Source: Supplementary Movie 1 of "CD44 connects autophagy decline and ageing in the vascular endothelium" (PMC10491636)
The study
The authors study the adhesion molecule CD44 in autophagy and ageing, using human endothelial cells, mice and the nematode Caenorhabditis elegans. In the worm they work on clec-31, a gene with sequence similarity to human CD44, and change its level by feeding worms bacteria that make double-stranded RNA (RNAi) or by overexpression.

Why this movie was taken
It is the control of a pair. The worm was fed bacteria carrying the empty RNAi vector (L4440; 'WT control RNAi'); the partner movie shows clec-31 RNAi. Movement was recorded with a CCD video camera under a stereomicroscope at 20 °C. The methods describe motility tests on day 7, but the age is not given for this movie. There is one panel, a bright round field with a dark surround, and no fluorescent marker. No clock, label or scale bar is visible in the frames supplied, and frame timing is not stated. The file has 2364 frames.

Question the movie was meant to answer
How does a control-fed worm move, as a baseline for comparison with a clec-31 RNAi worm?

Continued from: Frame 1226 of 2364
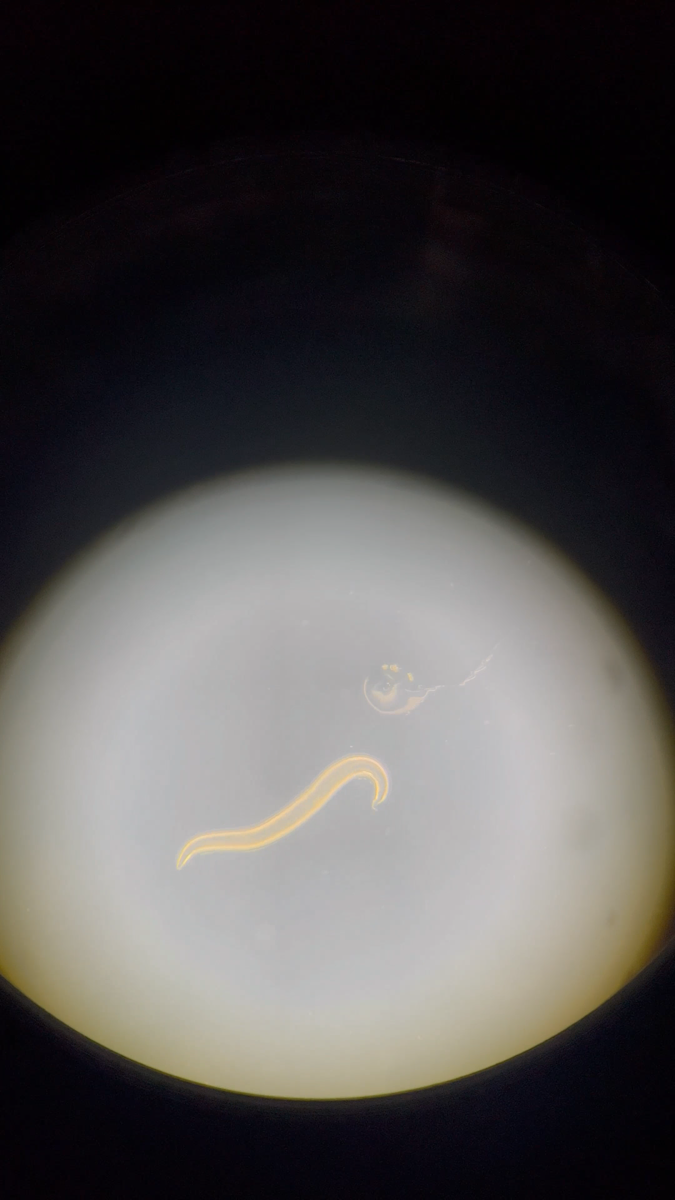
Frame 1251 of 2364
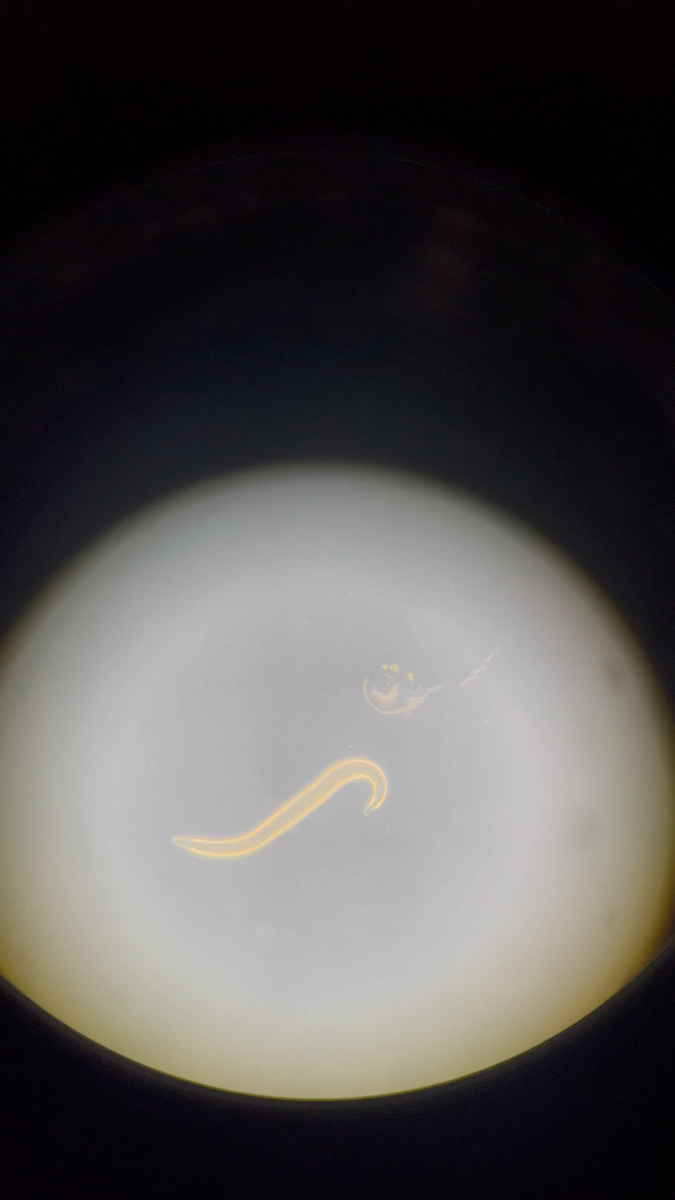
The worm continues backing, and the opposite bend now takes over the head. The remaining hook runs out at the nose, which swings through straight and curves gently to the other side. The shallow arc behind it meanwhile advances from about two fifths to a fifth or a quarter of the body length from the tip and deepens by about half as it enters the neck. This continuity supports an arriving wave as the main cause, with the head muscles probably trading contraction and relaxation as it passes, although active head steering could speed the swing. The regained depth also suggests the neck bends more readily than the midbody.

The trunk between the arc and the tail bend straightens, as expected where curvature passes from one sign to the other. The tail bend tightens slightly but scarcely advances, and the counter-kink stays confined to the tip. It has therefore not grown into the next wave; a passive tail spike looks somewhat likelier, though a slow posterior motor switch remains possible. The nose moves sideways and the trunk does not clearly retreat, so the wave still produces little thrust.

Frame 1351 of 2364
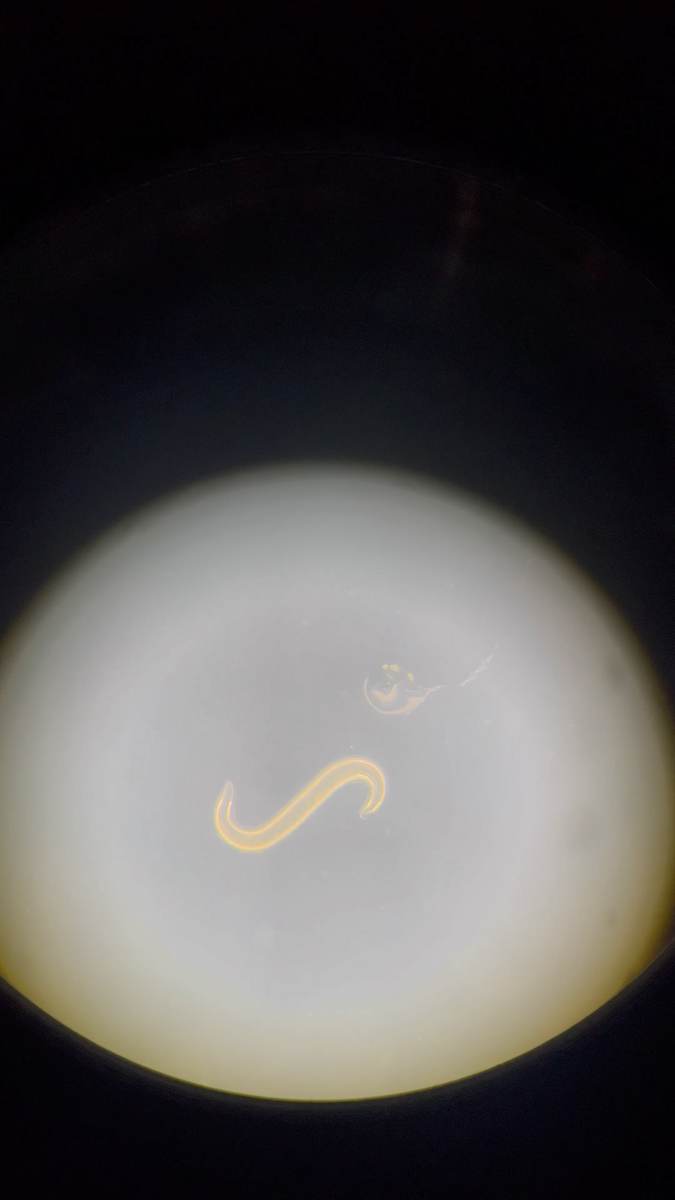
The worm stops backing and its head starts a bend that travels tailward again. The nose first curls quickly toward the inside of the existing arc, making a tight hook. The hook then broadens more slowly, and its peak shifts from just behind the nose to roughly a quarter of body length back as the tip straightens. An arriving backward wave could explain the first curl, but not this tailward spread.

Probably AVA and A-type drive has fallen and forward drive through AVB and B-type motor neurons is returning, with head motor neurons starting the bend. In other work, reversals often end with a deep ventral head bend and a turn. This could be one starting, but the ventral side cannot be identified and the head does not touch the body.

The tail bend stays put, so the new drive has not visibly reached the rear. The tip kink also stays confined, favouring a passive tail spike. The front draws in as it bends, without clear forward progress.

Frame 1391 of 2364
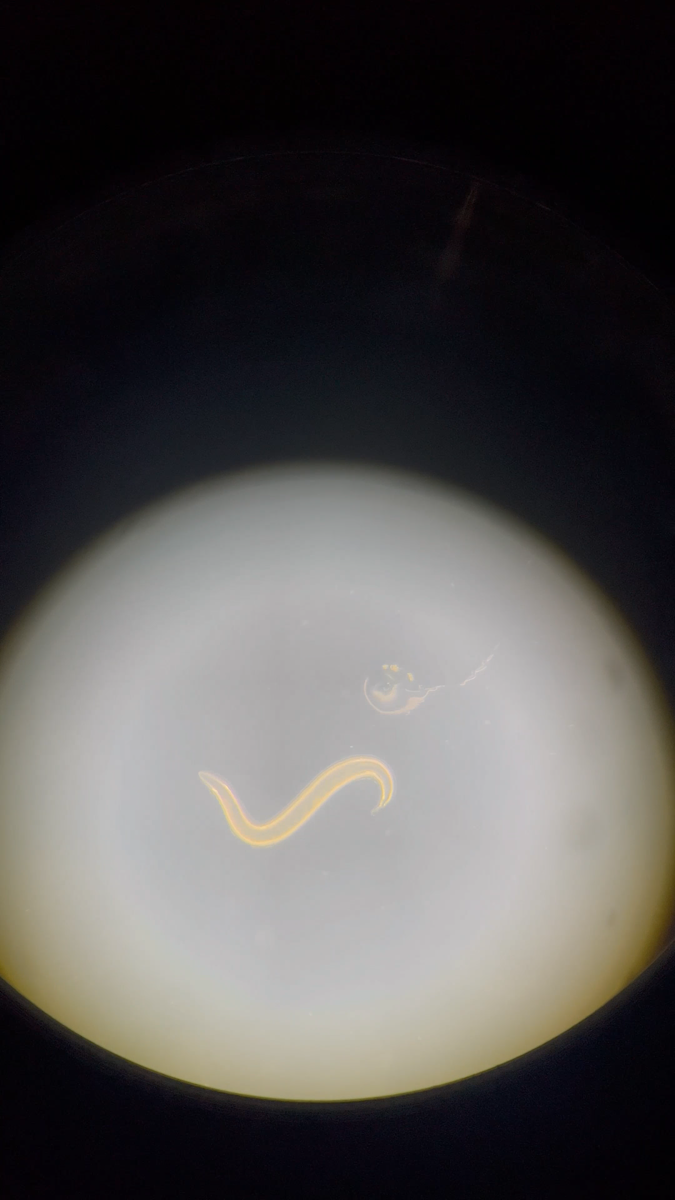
The worm opens the head hook into a forward-style bend sequence rather than closing it into a turn. The nose swings steadily outward, then slows as it curves gently to the opposite side. The old bend becomes a narrower corner behind the neck, its peak moving from roughly a quarter to three tenths of body length from the nose. This weakens my suggestion of a deep turn starting and better fits returning forward drive, with head motor neurons switching sides.

A similar head reversal earlier stalled as searching, so whether B-type motor neurons will carry this one through the trunk is open. The mid-trunk and tail keep much the same shape, but both slide a few hundredths of a body length opposite to the head's swing. Low traction would allow that recoil, although slight backward thrust from the retreating bend's slip, or leftover reverse drive, could contribute. Either way, the worm still makes no forward headway.

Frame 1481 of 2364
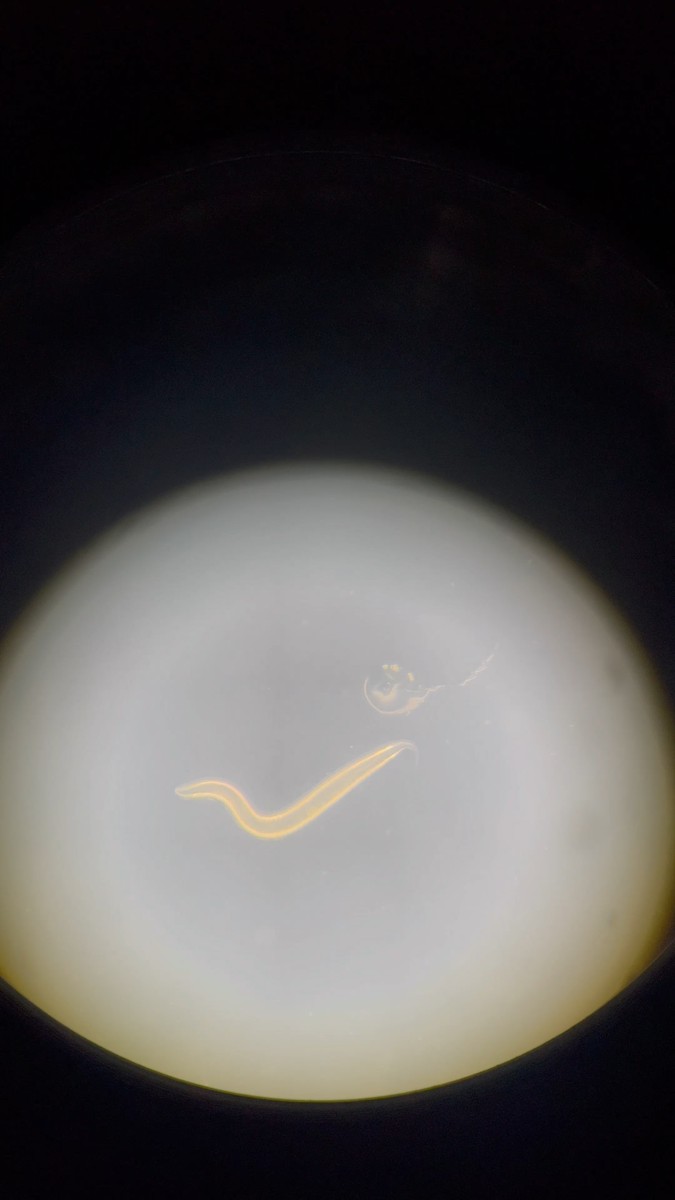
The worm now runs the forward pattern through both ends, so this head reversal has not stalled as the earlier one did. The tail bend loosens first, opening steadily and running out toward the tip until the rear trunk is nearly straight. Meanwhile the nose flicks briefly back, then swings quickly across, and the counter-bend deepens behind it. The corner between them shifts more slowly, from about 30 to 36% of body length from the nose.

B-type motor neurons are probably driving the trunk again. The tail opened before the head's large swing, so that swing did not cause it; an older bend leaving at the rear, or posterior muscle relaxing as A-type drive fades, could explain it.

The thin tail spike lags behind the outward sweep, as a passive structure dragged through fluid would. Nose and tail tip move apart while the corner slips slightly tailward: the worm is mainly uncurling, with little forward progress.

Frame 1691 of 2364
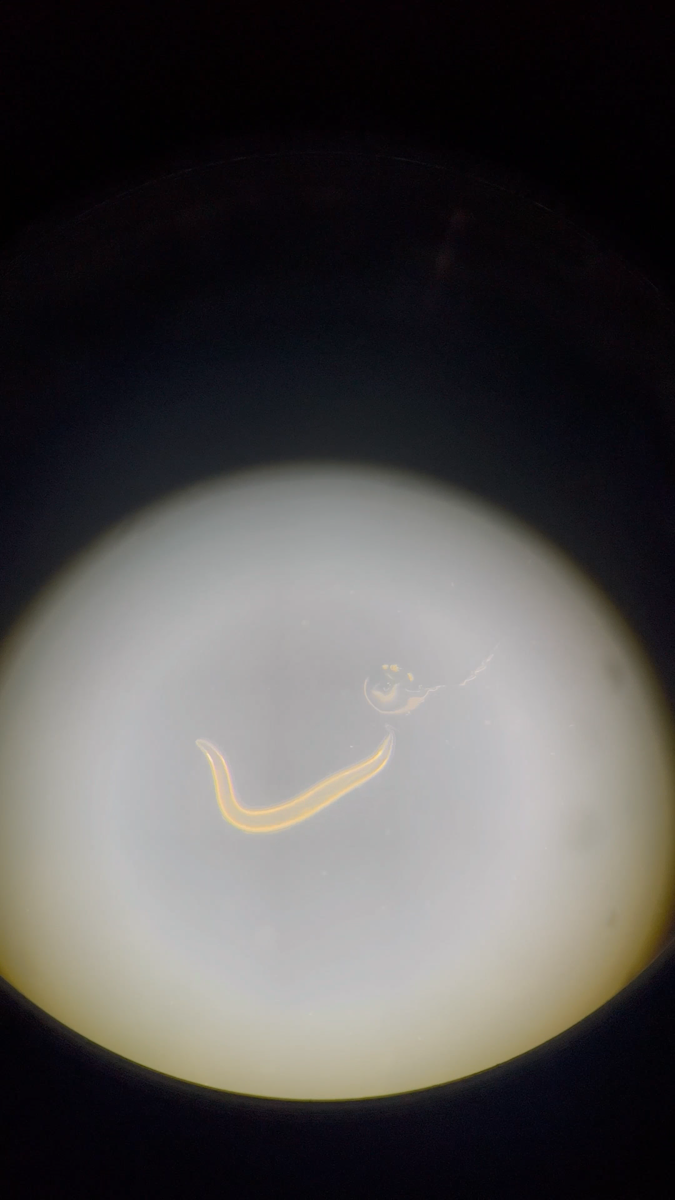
The worm runs the forward wave along one side of the body, but the opposite half of the wave does not get past the neck. The corner behind the neck spreads rearward through the trunk and ends as a tail bend about nine tenths of the way back. Meanwhile the nose curls quickly to that same side, the hook rounds and retreats more slowly, and the nose swings rapidly out again. The new bend now sits at about a third of body length from the nose, nearly where its predecessor began.

The counter-bend between the two shrinks and vanishes in the neck, about a fifth to a quarter of the way back. The worm is then briefly curved to one side along its whole length, a C-shape, before the trunk flattens between head and tail bends. B-type motor neurons are probably passing the old bend along, each body region recruited by the curvature ahead of it. The new same-side head bend may have come too soon for the short counter-bend to be passed on; weak drive to the opposing muscle would look similar. So the cord can carry a bend rearward, but the midbody never alternates.

A crawling worm with good grip would advance by about a wavelength per cycle (PMC2430527). This one shifts only one or two hundredths of its length. Poor traction could explain that, but a one-sided C-shaped bend would also give little forward thrust.

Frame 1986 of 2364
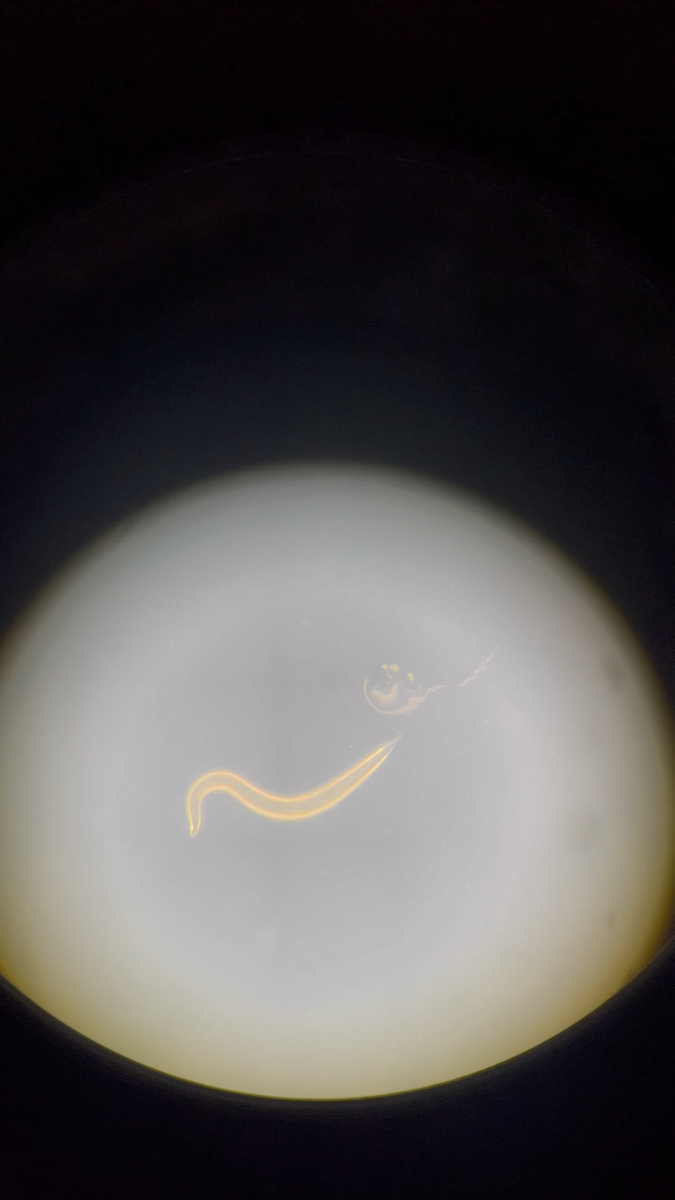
The worm continues forward-style bending but more slowly: this partial cycle already spans more of the recording than the previous one, assuming even frame timing. The nose first swings quickly across as the old tail bend runs out. The new head bend then nearly stalls while the nose nods repeatedly, straightening and flexing again, before deepening into a hook that rounds as the tip straightens, with its peak about a fifth of body length from the nose. The opposite trunk bend shifts early, then creeps back from the front trunk to about midbody while broadening.

B-type motor neurons are probably still passing the bend rearward, but weakly; lower forward drive through AVB or slower trunk muscle would look alike. The nodding shows that the head circuit stays active while the trunk slows. Unlike the counter-bend that vanished in the neck earlier, both bends here stay distinct. However, the midbody is bent to the same side as before, so its ability to bend the other way has not been tested again. The two bends are about a third of a body length apart, giving a wavelength shorter than the body, as in crawling. The tail scarcely advances, so the wave is still slipping.

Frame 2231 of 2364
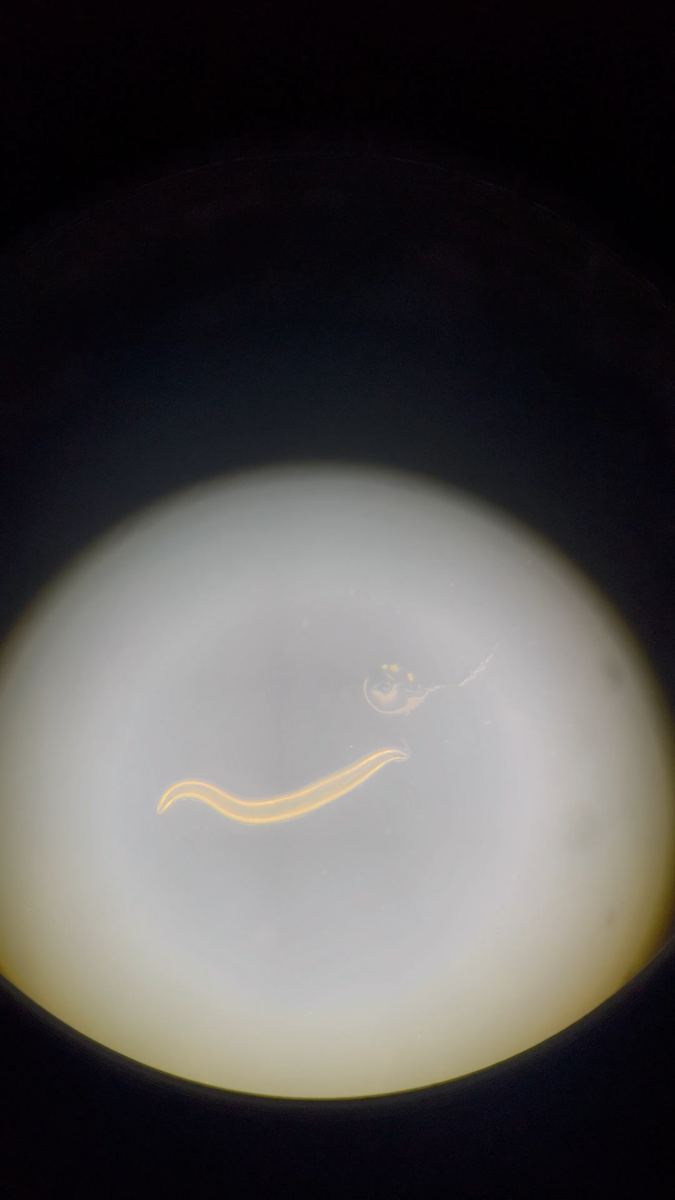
The worm's forward wave slows to a creep and then gives way to backing. The nose swings outward and curls to the opposite side twice, briefly at first and then for a longer spell. This counter-bend is not passed on; the nose straightens and hooks back. Meanwhile the tail holds still and the trunk bend creeps on tailward, from about 50% to 60% of body length from the nose. Then, much faster, the trunk bend shifts headward to about 43%, the neck bend moves closer to the nose, and a new bend appears just ahead of the tail tip.

The slowing fits the falling forward drive suggested earlier, since slow trunk muscle alone would not explain such quick bending afterward. Probably AVA and A-type motor neurons have taken over; the trigger is not visible. The hook and neck bend move first and the tail bend appears last, as at the start of the earlier reversal. This is the second time head searching over a nearly held trunk has ended in reversal, so these pauses look more like circuit-state changes than muscle failure. The flatter body spreads its ends apart without clear retreat, so backing still slips.

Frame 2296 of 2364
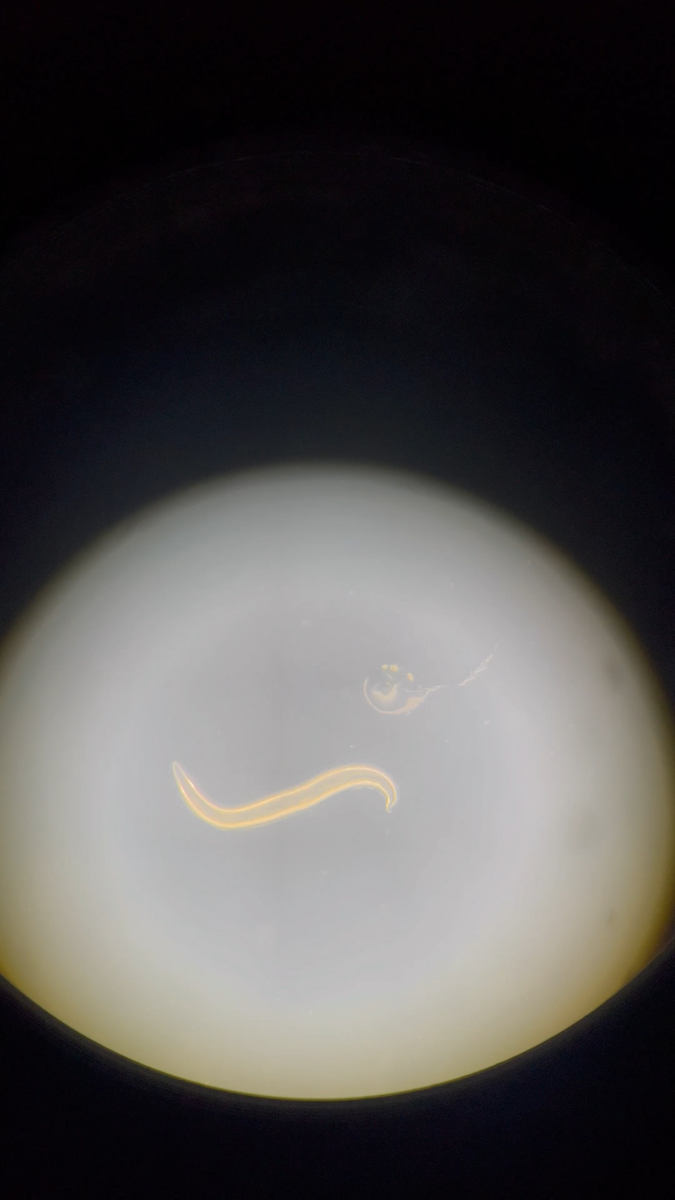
The worm's backing wave is now established from end to end, confirming that the earlier quick bending was the start of a reversal. The neck bend runs out at the nose, which swings through straight and then curves to the opposite side as the trunk bend arrives, moving from over two fifths to between a fifth and a quarter of body length from the nose. The tail keeps curling steadily, and its new bend deepens strongly and spreads headward into the rear trunk.

A-type motor neurons are probably driving this sequence under AVA, with dorsal and ventral muscle taking turns; the head swing could be the arriving wave, active steering or both. The two opposite bends lie nearly two thirds of a body length apart, with an almost straight trunk between them. That implies a wavelength of about 1.3 body lengths, longer than before. In other work, wavelength lengthens as resistance falls, and exceeds the body length in thin liquid (PMC4277086). Wavelength alone is therefore weaker evidence for crawling than I suggested, although with only two bends on the body a weakly bent midbody could give the same spacing.

The trunk bend moves over the substrate nearly as far as along the body, so almost all of the wave is lost to slip.

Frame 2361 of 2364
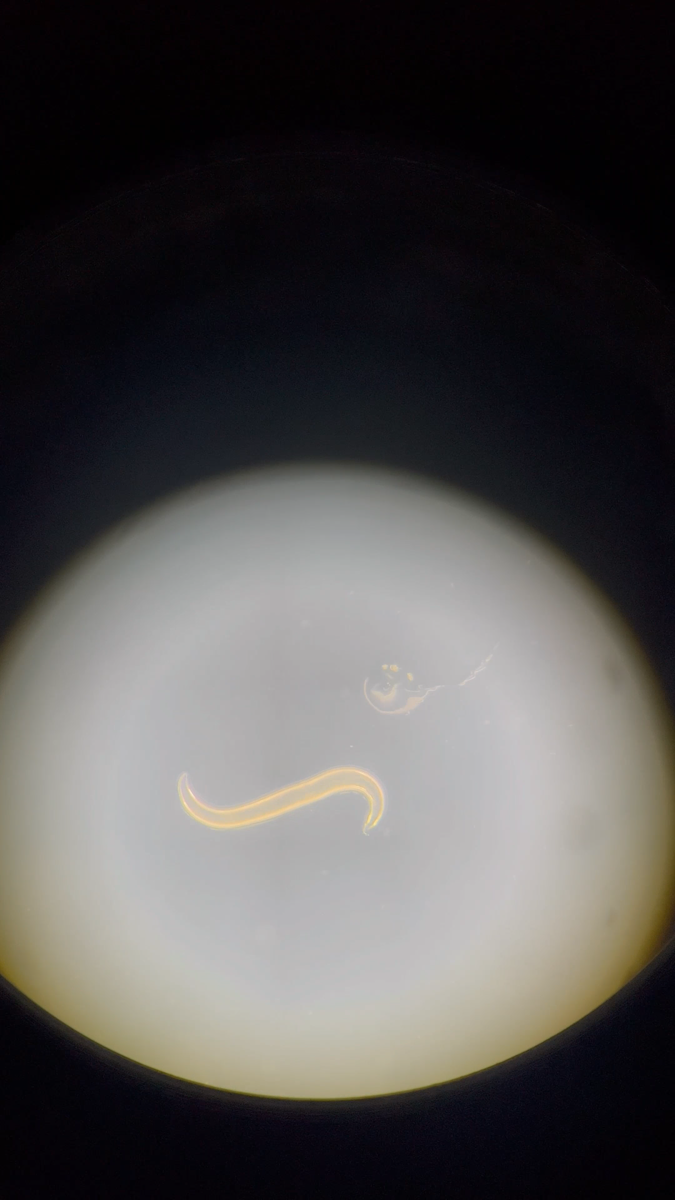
The worm is still backing as the recording ends, its head and tail bends deepening together on opposite sides. The tail curls steadily inward as its bend broadens headward. The nose curls more slowly to the other side, and the front bend tightens and spreads toward it from a fifth to a quarter of body length back. A-type motor neurons are probably still driving alternate muscle sides under AVA; head motor neurons may add to the nose curl. The tail tip keeps its small kink without passing it forward, again favouring a passive spike.

The mid-trunk barely moves, and both ends draw inward, so the worm curls up more than it retreats.

As a baseline, this control worm can bend both ways at head and tail, send waves in either direction and switch after pauses. Its midbody, however, bends shallowly and has stayed on one side or nearly straight since the first reversal. Poor traction and weak midbody alternation could both explain the slip, so distance travelled alone is a poor measure of its neuromuscular health; bend amplitude, alternation and rate would compare better with clec-31 RNAi if surface, age and timing match. One worm cannot show the normal range.

